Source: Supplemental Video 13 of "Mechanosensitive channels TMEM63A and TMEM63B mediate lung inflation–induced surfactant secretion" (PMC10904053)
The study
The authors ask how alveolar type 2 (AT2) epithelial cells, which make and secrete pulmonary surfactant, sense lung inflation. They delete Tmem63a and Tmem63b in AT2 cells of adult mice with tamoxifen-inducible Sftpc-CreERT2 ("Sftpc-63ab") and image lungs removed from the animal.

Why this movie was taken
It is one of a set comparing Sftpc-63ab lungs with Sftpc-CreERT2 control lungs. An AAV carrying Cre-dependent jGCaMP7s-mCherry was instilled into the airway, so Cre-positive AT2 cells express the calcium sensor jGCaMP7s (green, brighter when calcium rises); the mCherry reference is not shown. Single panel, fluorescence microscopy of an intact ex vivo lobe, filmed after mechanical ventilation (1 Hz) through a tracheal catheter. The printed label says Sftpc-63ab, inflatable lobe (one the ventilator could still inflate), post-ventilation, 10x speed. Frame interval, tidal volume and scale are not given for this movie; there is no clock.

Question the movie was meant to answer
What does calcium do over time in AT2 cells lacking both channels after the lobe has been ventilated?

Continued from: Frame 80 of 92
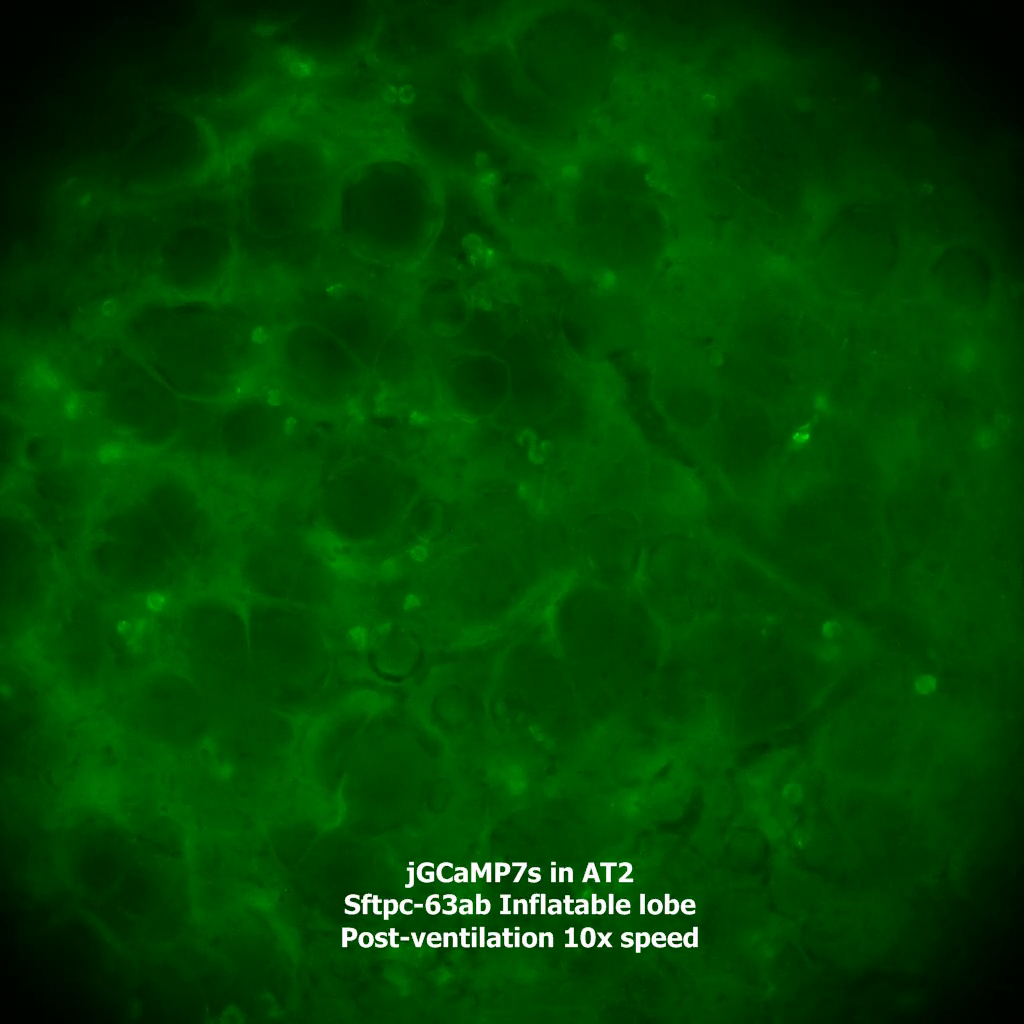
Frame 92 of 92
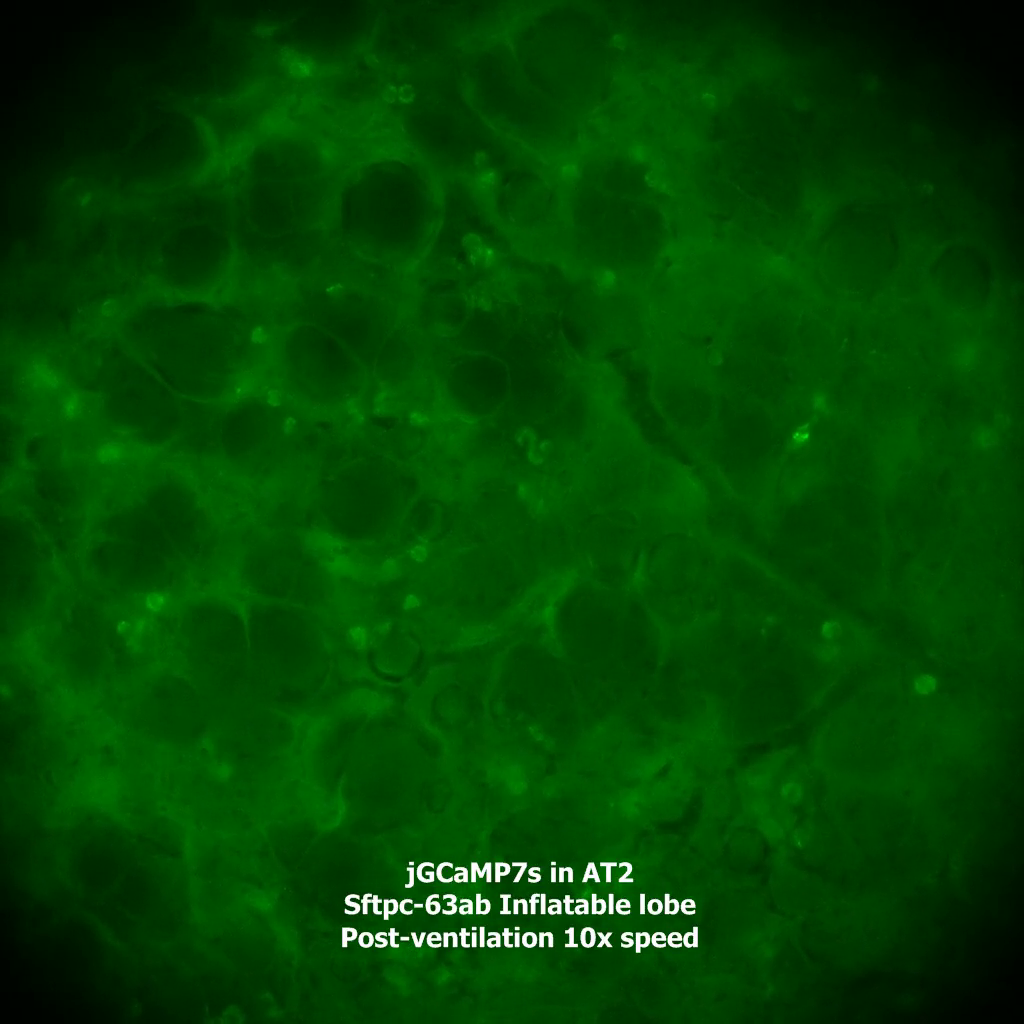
The AT2 cells finish the movie without a calcium transient. The curled group in the central septum, the cluster beside the large dark airspace and the isolated bright cells neither pulse nor recruit neighbours, and the faint dimming is again largely shared with the septa. Most alveoli stay open without visible new stretch, although the round airspace beside the central septum no longer has a clear rim.

Across the notes, no AT2 cell shows a clear calcium transient, so ventilation has left no visible train of whole-cell rises here. In the companion film of a Sftpc-CreERT2 control lobe, labelled with the same speed, about twenty cell-sized bodies do brighten abruptly at different times and fade over several frames. The simplest reading is that TMEM63A/B supply, or trigger, the calcium entry that starts those rises, and that without them the cells may receive too weak a signal to drive lamellar-body fusion. Secretion itself is not measured, and each film shows a single lobe; a brief response during ventilation, very slow changes or cells unable to respond at all remain possible. A stimulus such as ATP would separate these.

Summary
AT2 cells sit in the alveolar walls and store surfactant in lamellar bodies. In normal lung, inflation stretches them, calcium rises (as brief oscillations in live mouse alveoli, PMC9529882), and the bodies fuse with the apical membrane, releasing surfactant that keeps alveoli open. TMEM63A and TMEM63B are candidate stretch-gated channels for that calcium entry, and this lobe was targeted to lose both in AT2 cells.

From frame 1 to 92 (real time unknown), the presumed AT2 cells show no calcium flash, oscillation or spread to neighbours in any frame. Sensor signal falls by about 30%, fastest at the start, and the septa dim by nearly the same fraction, so bleaching probably explains most of it. Beneath that shared loss the cells differ, and a few fade more than the rest. The lobe creeps slowly, by a few percent of an airspace's width, with less than 1% average stretch in the plane of view. Most airspaces persist, but several lose their sharp rims from about frame 29 onward while a septal band sharpens, showing slow settling, fluid movement or focus drift.

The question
After ventilation, AT2 cells targeted for loss of both channels show no calcium transients; any slow change is a fall, not a rise. Among 178 bright spots, none rises more than about 4% above its own slow trend, although a sudden 8% rise would have been detected in nearly all of them. The companion Sftpc-CreERT2 control lobe, labelled with the same speed, is not silent: about twenty cell-sized bodies brighten abruptly, five by more than 10%, each staying above half its peak for about eight frames. A collapsed Sftpc-63ab lobe is silent too. This supports a need for TMEM63A/B in the calcium activity that follows ventilation. Limits remain: one film per condition, few open airspaces visible in the control lobe, and no pre-ventilation record. Without mCherry, a slow calcium decline cannot be separated from bleaching or focus, and without a stimulus such as ATP, cells that lack the trigger cannot be told from cells that cannot respond.

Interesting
1. Some cells fade faster than others, and they do so throughout the movie. The bright cell below and beside the largest lower airspace keeps about a third of its signal above background, whereas the round isolated cell keeps nearly two thirds, close to the typical cell. Calcium left elevated by ventilation could be clearing through a remaining route. Low confidence, since the fading cell also blurs. Test: jGCaMP7s/mCherry ratios from before ventilation onward, with focus stacks.

2. Several rimmed airspaces lose their edges, and the round one beside the central septum has no clear rim by frame 92. Air may be giving way to liquid, or small alveoli losing volume, as weak surfactant would allow. The rim loss is clear, its cause uncertain. Test: image airspace volume with a liquid dye in both genotypes, then add surfactant.

3. Control cells fire one by one rather than together, and at least one fires twice (near frames 15 and 52). Each cell probably keeps its own trigger after ventilation, so the missing step here may be starting a transient rather than passing it on. Moderate confidence in the timing, low in the cause. Test: apply ATP to Sftpc-63ab lobes, and block ATP signalling or gap junctions in controls.

